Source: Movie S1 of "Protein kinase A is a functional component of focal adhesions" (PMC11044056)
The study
The authors ask whether protein kinase A (PKA) is found in focal adhesions, the contacts that link the extracellular matrix to the actin cytoskeleton, using fixed-cell staining, biochemistry and live imaging of cultured cells.

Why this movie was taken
It shows a live cell expressing PaxRAKS, a PKA activity sensor fused to paxillin so that it goes to focal adhesions. The sensor carries a GFP whose brightness depends on PKA activity and an mCherry reference for the local amount of sensor. Both channels were captured simultaneously on a confocal microscope. The single panel appears to be the GFP:mCherry ratio in a rainbow colour scale: cool colours mean a low ratio (low PKA activity), warm colours a high ratio; black is background. The cells are described as migrating; no drug treatment is mentioned for this movie. The cell line (probably REF52 rat fibroblasts), frame interval and scale are not stated for this movie, and no clock or scale bar is visible in the frames seen.

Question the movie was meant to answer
How is PKA activity distributed within and between individual focal adhesions, and does it change over time?

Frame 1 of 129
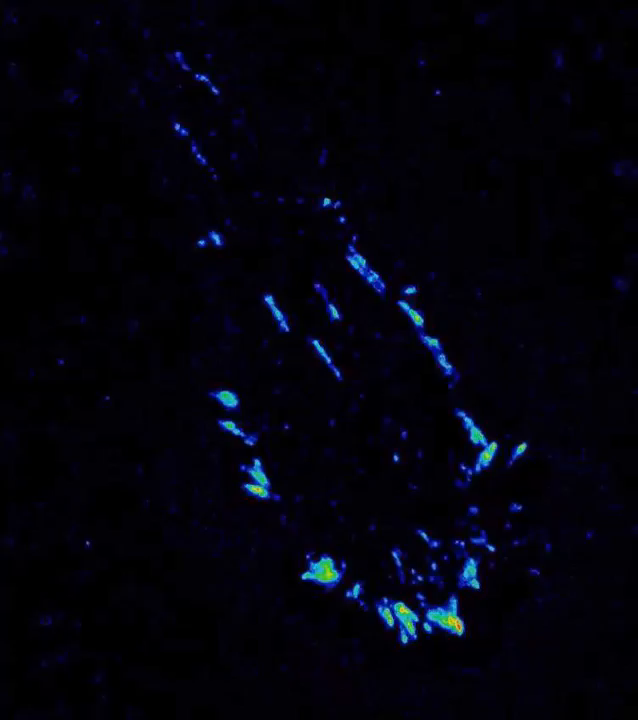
Focal adhesions anchor this cell: integrins grip the matrix, and talin, vinculin and paxillin couple them to contractile actin bundles. A migrating cell must keep building, loading and dismantling these contacts. PKA, switched on by cAMP and often held in place by anchoring proteins, is known from other work to phosphorylate adhesion and actin regulators. PaxRAKS puts a PKA substrate into the adhesions themselves, so its GFP:mCherry ratio reports the local balance of PKA against the phosphatases that oppose it, corrected for how much sensor is present. The movie asks whether that balance is uniform and steady.

At the start it is not uniform. The cell holds on mainly around its periphery, and the large adhesions clustered at its broad end have the highest ratios, while the slender adhesions under the cell body and the broken rows toward the narrow end are low. Activity also differs inside single adhesions: one large contact at the broad end peaks at one tip, and others have small internal hot spots. The low rims may partly reflect weak signal at adhesion edges. The broad end is probably the leading edge, but one frame cannot show direction of travel, or whether these hot spots persist.

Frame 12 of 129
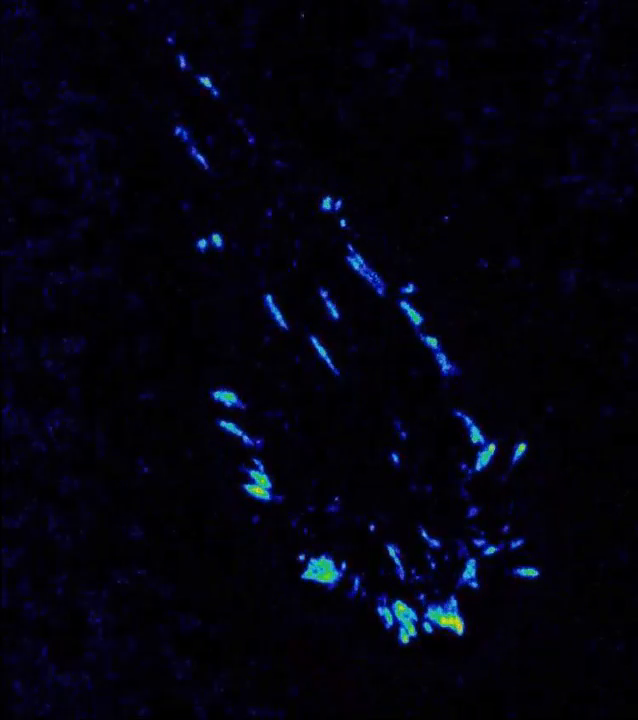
The cell is building new adhesions on one flank of its broad end while its established ones stay put. Beside the cluster of small contacts there, a barely detectable spot grows steadily into a distinct, elongated adhesion pointing outward, and a few neighbours become clearer. This looks like nascent contacts maturing as actomyosin pulls on them, probably beneath a protrusion on that side. The new contact soon reaches a mid-range ratio, so PKA activity is apparently present early in its life, although a ratio image cannot separate sensor arrival from kinase activation.

In older adhesions, the pattern of activity is partly stable. The large contact at the broad end keeps its hot corner, though it ends less intense, and two contacts on the flank stay highest toward their outer tips. The big rounded adhesion loses its small internal peak, while a paired one on the opposite side dips and recovers, a change close to flicker. Lasting local differences suggest PKA and phosphatases are balanced within sub-regions of an adhesion. Net migration is not yet visible.

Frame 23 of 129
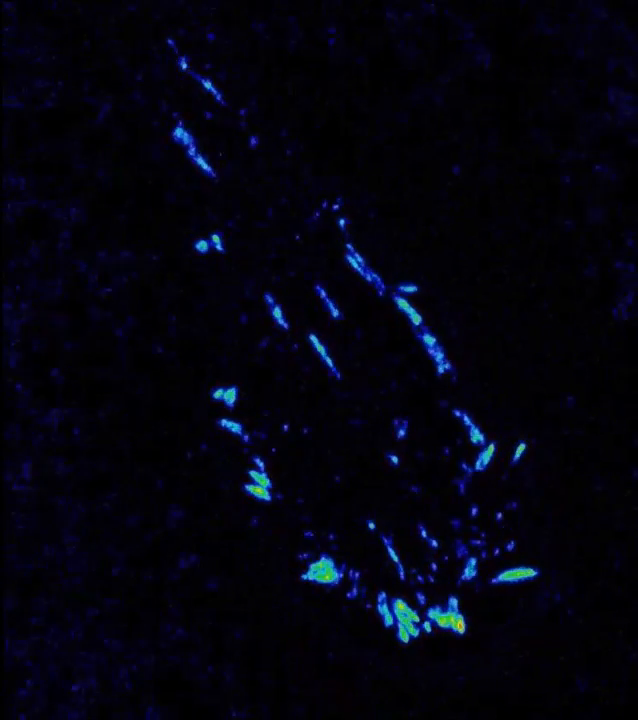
The young adhesion on the flank of the broad end is maturing by growing inward. Its outer tip stays anchored while its inner end extends toward the cell centre, roughly doubling its length. This fits paxillin and its partners being added along a contractile actin bundle that pulls on the contact, though actin is not labelled here. Its mid-range ratio spreads along the new length, so PKA activity seems to extend with the adhesion. Several small contacts beside it break into dim dots instead, probably turning over without maturing.

Further back, a small contact at the upper end of the long flank row fades progressively almost to nothing, most likely by disassembly, although a ratio image cannot exclude a fall in activity alone.

The large contact at the broad end keeps its hot corner, which strengthens, weakens and partly recovers, ending concentrated near the outer tip. PKA activity thus fluctuates in strength there while its location persists.

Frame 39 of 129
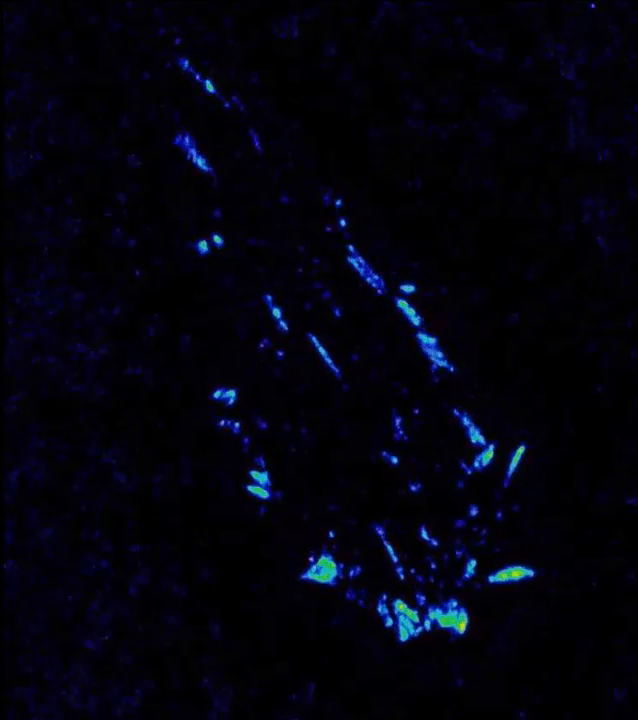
The cell is remodelling its contacts selectively, strengthening some at its broad end while losing others beneath and behind it. One of the slender adhesions under the cell body thins, breaks up and is nearly gone, while its neighbour persists. On the opposite flank a small contact fragments into dots. Both probably reflect disassembly as paxillin and its partners leave, though falling sensor activity could add to the fading.

The young adhesion at the broad end lengthens only slightly more before its inward growth stops, and it thickens a little. Its ratio peak now lies along its middle and has risen, and its outer tip has retreated slightly, perhaps sliding under tension. A second slender contact further up that flank roughly doubles in length, almost entirely by inward growth from a nearly fixed outer tip.

The large contact's hot corner weakens unevenly but stays at its outer edge, so the site of high PKA activity again outlasts its peak strength. The rise in the young adhesion over the same frames argues against a purely cell-wide drop in PKA activity.

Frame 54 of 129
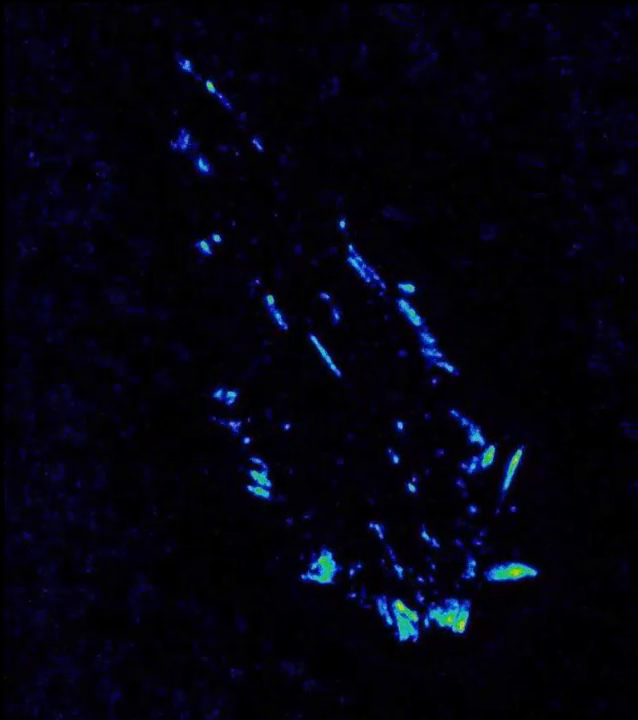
The cell is taking contacts apart at several sites while reinforcing two on the young adhesion's flank. Near the narrow end, a once-continuous adhesion fades through its middle and is left as two separate pieces. A slender adhesion beneath the broad end breaks into fragments, and a long flank contact divides into oblique strips. The big rounded adhesion hollows out, and the low-ratio hole in it opens toward its outer side. Loss from within suggests that paxillin and its partners leave in patches, perhaps where tension along the attached actin bundles drops, though local PKA decline could contribute.

Meanwhile the slender contact up the flank from the young adhesion lengthens inward by almost half, with its highest ratio in its outer half, and the young adhesion thickens around a high-ratio core. A faint piece beside the pair on the opposite flank brightens and becomes distinct. The large contact's hot corner strengthens, then weakens, and is joined by a second, inner peak, so high PKA activity can occupy more than one site within an adhesion. The growing contacts extend inward and their outer tips do not move out, so no advance of this flank is visible.

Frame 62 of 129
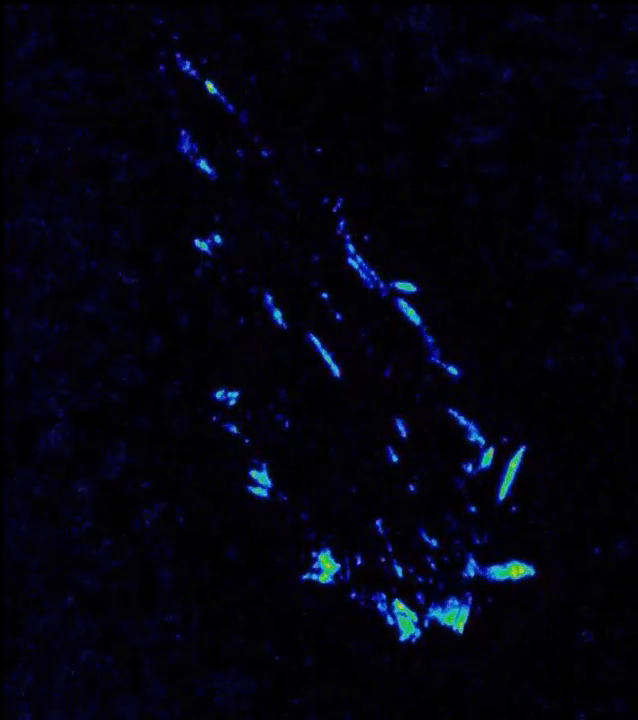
The slender contact up the flank from the young adhesion is consolidating. Its faint inner end fills in until the contact is thick along its length, while its outer tip stays put. Its ratio peak remains in the outer third, but the inner third climbs from low to mid-range, so PKA activity again follows growth. On the long flank row, the small contact that lies across it also lengthens toward the cell centre, probably along a new line of pull.

Disassembly continues nearby. The hollow in the rounded adhesion is now open on its outer side, leaving a hooked contact whose remaining inner arm has high-ratio spots. At the narrow end both pieces of the split adhesion survive, but a small isolated contact further in fades stepwise to a dot, while the outermost contact keeps its hot spot. The oblique strips lower in the long row also dwindle, leaving a compact contact at their far end.

The large contact's second peak has faded, but its corner remains highest, suggesting the inner site was transient. The young adhesion keeps its core, arguing against a cell-wide fall in PKA activity.

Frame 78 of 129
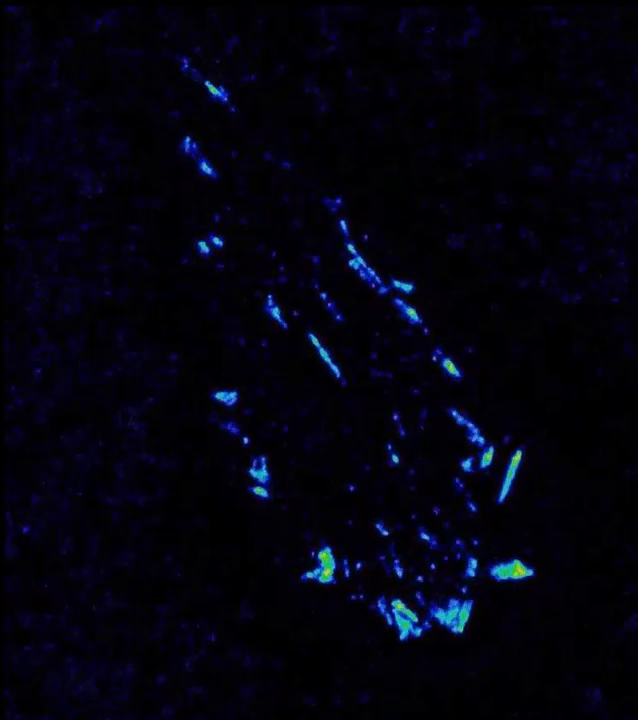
High PKA activity disappears from the large contact at the broad end. Its hot corner, a fixed site until now, falls until it barely stands out from the rest of the contact, and the contact resolves into parallel strips, perhaps separate actin-linked subunits. The contact itself survives, so a kinase-phosphatase balance can shift without the adhesion being dismantled.

The reverse happens on the long flank row. The last oblique strips leading to the compact contact at the far end vanish, and that contact thickens and gains a high-ratio centre, probably as paxillin and its partners concentrate at one loaded site. On the opposite flank, a cluster of three small pieces merges into one contact but stays mid-range, so consolidation does not always bring high activity. The hooked remnant of the rounded adhesion narrows to a crescent with high-ratio spots near its ends.

Reinforcement can also reverse. The contact lying across the row thins and fades after its recent growth, a slender contact beneath the cell body breaks into faint dots, and the young adhesion loses its inner tail but keeps its core. The slender contact's peak shifts nearer its outer tip. These opposite changes favour local regulation over a cell-wide PKA swing.

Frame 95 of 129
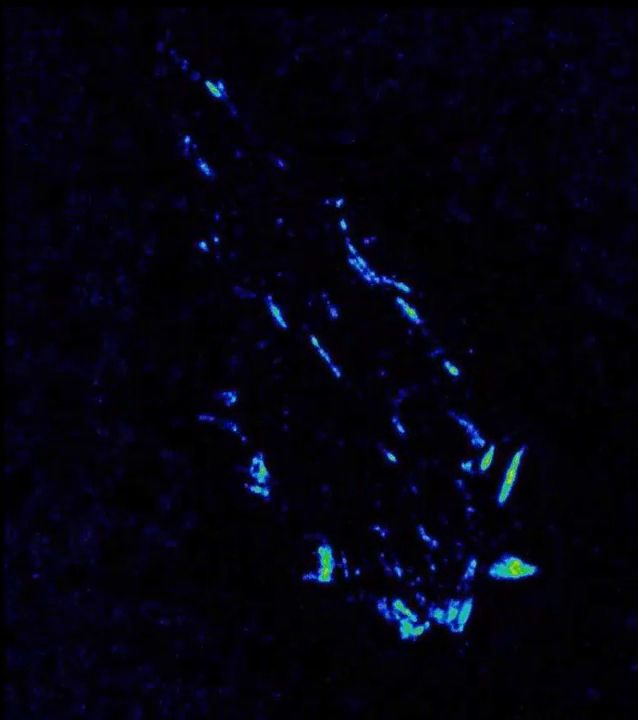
The cell reinforces several contacts in place, and PKA activity shifts within them. The slender contact thickens, and in the last few frames its ratio peak jumps from near the outer tip to the middle. The young adhesion broadens around its persistent core, while the shorter contact near the slender one fills out, its high-ratio core dipping and returning. Sites of high PKA activity can therefore shift within a contact that stays anchored, perhaps as anchored kinase, phosphatases or local load redistribute; the ratio cannot say which.

The rounded adhesion's collapse is almost complete. What remains is an upright bar, with only a faint foot, and the bar's ratio climbs to strong peaks before easing, so loss of much of a contact need not lower activity in the rest. The compact contact in the long row loses its high-ratio centre for several frames and then largely regains it.

Beneath the cell body, one slender contact fills into a continuous spindle with a higher centre as its neighbour thins. On the opposite flank, a small pair fades while a low-ratio streak lengthens outward, possibly along a shifting cell edge. The strips of the large contact separate further and stay mid-range. Opposite trends in neighbouring contacts again argue for local control.

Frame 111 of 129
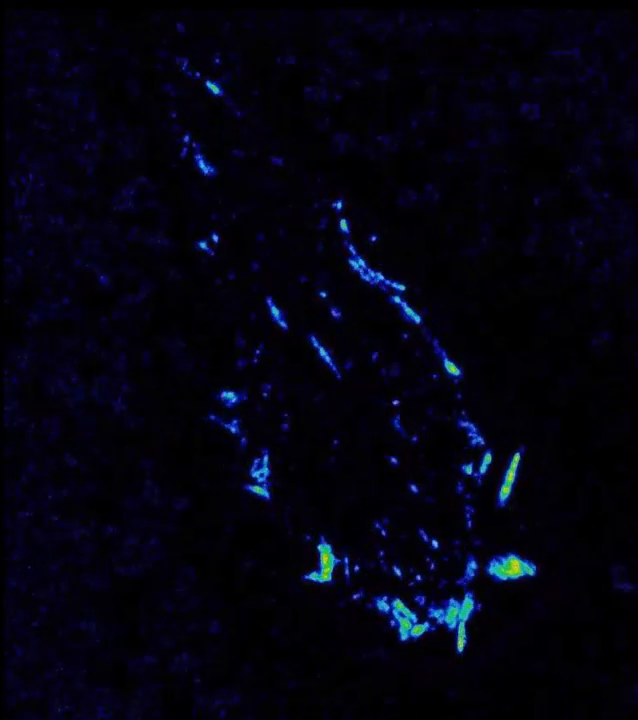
The cell establishes a new adhesion at the outer margin of its broad end. A dim spot appears just beyond the parallel strips, then fills inward until it becomes a narrow contact meeting them. It lies beyond the previous margin by about a third of the young adhesion's length, the clearest sign so far of protrusion there, supporting the broad end as the leading edge. The growth fits paxillin assembling along an actin bundle under pull. Its ratio is low while it forms and rises only in the last few frames, so here high PKA activity follows assembly.

On the side of the broad end away from the young adhesion, the upright bar left by the rounded adhesion rebuilds its foot into an L shape as its ratio climbs. Elsewhere gains again prove reversible. The short contact on the young adhesion's flank thins, splits and loses its high-ratio core, while the young adhesion keeps its core and the slender contact stays high with a peak that shifts along it. On the opposite flank, one cluster's upper part becomes patchy and lower in ratio as its lower piece consolidates into an oblique strip. In the long row, the compact far contact brightens as the one above it loses its central peak. PKA activity therefore varies locally, and tracks remodelling only loosely.

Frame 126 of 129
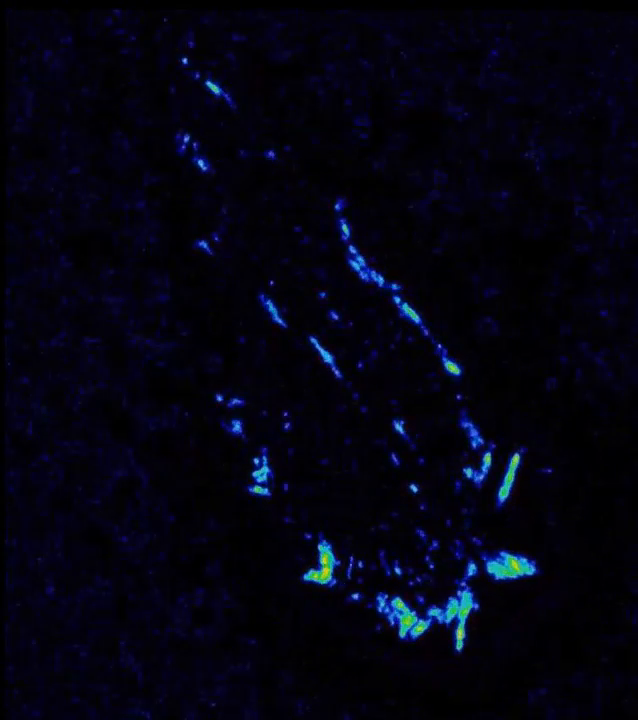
High PKA activity returns to the outer margin of the broad end. The new outer contact heats steadily until its core is among the hottest sites in the cell, then cools again, while its outer tip neither advances nor retreats. Protrusion there has apparently paused, so this swing in the kinase-phosphatase balance does not accompany a change in the contact's reach.

The L-shaped contact on the other side of the broad end keeps rebuilding. Its foot thickens and turns from mid-range to high, and its upright stays hot with only modest fluctuation, so here growth and PKA activity rise together. Other flares are shorter: the short contact and the slender contact's outer tip each brighten briefly, at different times from one another, which argues against one cell-wide or imaging pulse. The young adhesion spreads slightly while its high-ratio core shrinks.

Beneath the body near the broad end, a contact that had faded refills into a short, tapered streak aligned with the slender ones behind it, suggesting that paxillin reassembles along the same axis of actin pull. On the opposite flank, a compact contact breaks into weak dots, probably by disassembly, and a spot below it partly refills.

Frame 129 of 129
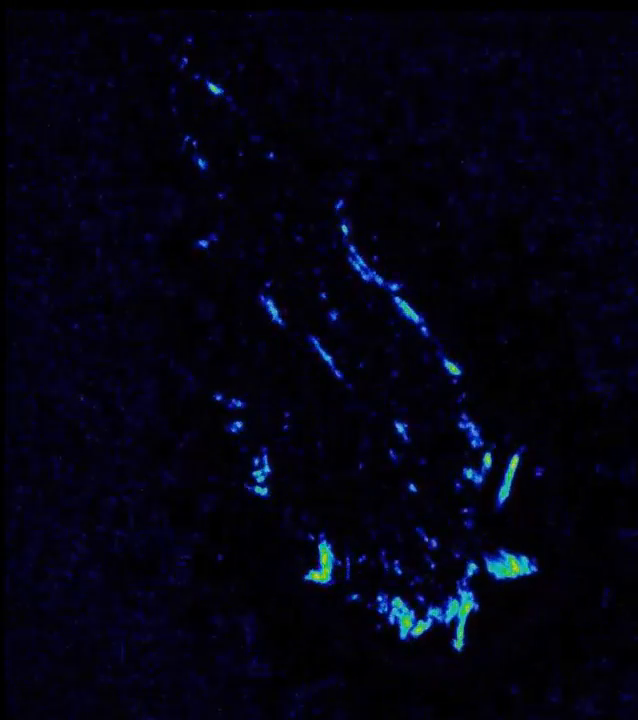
The cell holds nearly the same adhesions in place over these last frames, so there is no clear new assembly or disassembly. The recently refilled contact beneath the body survives, and small changes in the slender contacts and scattered dots are no larger than frame-to-frame flicker.

PKA activity keeps its local pattern: the L-shaped contact retains its hot foot, the young adhesion its core and the slender contact a high ratio near its outer tip. The new outer contact cools further to mid-range while its position holds, so its peak was transient.

Across the movie, PKA activity differs between adhesions and between sub-regions of one adhesion. The young adhesion's core persisted, the slender contact's peak moved along it, and the large contact's hot corner vanished without that contact being lost. This fits a locally set balance of PKA and phosphatases, perhaps through anchoring proteins, though the movie shows neither the mechanism nor that PKA drives turnover. The cell remodelled its contacts extensively but made little clear net advance; only the new outer contact reached beyond the earlier margin.

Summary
Focal adhesions couple integrins on the matrix to actin bundles, through proteins including paxillin. PaxRAKS reports the local balance between PKA and opposing phosphatases. No clock is shown, so times are frame numbers; 87 of the 129 frames are distinct images.

At frame 1, ratios were highest in large contacts at the broad end and low in slender contacts under the body and toward the narrow end. A new adhesion on the flank of the broad end appeared by frame 12, lengthened inward until about frame 30, thickened gradually to frame 111 and persisted to frame 129. A slender neighbour more than tripled in length between frames 23 and 62. Both grew at their inner ends, and their outer tips stayed nearly fixed or slid slightly inward, which fits assembly along pulled actin bundles, though neither actin nor force was imaged. A big rounded adhesion hollowed from about frame 39, opened into a hook by frame 62, was reduced to a bar with a faint foot by frame 95, and regrew its foot into an L by frame 126. Contacts under the body and along both flanks fragmented or faded. An outer contact formed beyond the broad-end margin between frames 97 and 111, then stalled. Contacts were extensively remodelled with little clear net advance.

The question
The movie partly answers it. Sensor ratio differed between adhesions (frames 1, 39 and 129) and within them: the young adhesion had a high core from frame 39 onward, and a hot corner in one large contact stayed in place while declining, then was lost by frame 78. The pattern changed over time: the slender contact's peak lay in its outer third, jumped to its middle at frames 92 to 96 and was back near its outer tip by frame 129, and the new outer contact's ratio rose from low to very high between frames 109 and 122, then fell by frame 128. The rounded adhesion's ratio rose slowly, from about frame 23 to the end, as it was remodelled. Opposite trends in neighbours and staggered peaks favour local control. However, this is one cell without a PKA-insensitive sensor or inhibitor control, and thin edges and flicker limit fine detail. The movie cannot separate kinase from phosphatase changes.

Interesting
First, high ratios concentrated at the broad end while slender contacts under the body stayed mostly low (frames 1 to 129). This could reflect front-biased PKA signalling, known from other migrating cells, although membrane hot spots there did not directly match adhesions (PMC9361040), or simply adhesion size. The pattern is clear but its cause is uncertain. Comparing size-matched contacts with a phosphosite-mutant sensor would test this.

Second, the strips in the long flank row disappeared while the compact contact at their end survived. It gained a high centre by frames 74 to 78, dipped at frames 80 to 87, largely recovered by frame 96 and was high from frame 110 to the end. Load shifting onto the survivor might raise PKA activity; in other cells, leading-edge PKA activity falls when myosin is inhibited and rises with stretch (PMC9361040). I am fairly sure of the change, but the mechanism is a guess. Traction microscopy with acute myosin inhibition could test it.

Third, PKA activity and adhesion fate were loosely coupled: the large contact lost its hot corner yet survived as strips, the rounded adhesion grew hotter while losing much of its structure and hotter still as it rebuilt, and other contacts consolidated at mid-range ratios. PKA may tune adhesions rather than decide turnover. Confidence is moderate; adhesion-targeted PKA inhibition with lifetime tracking would test it.

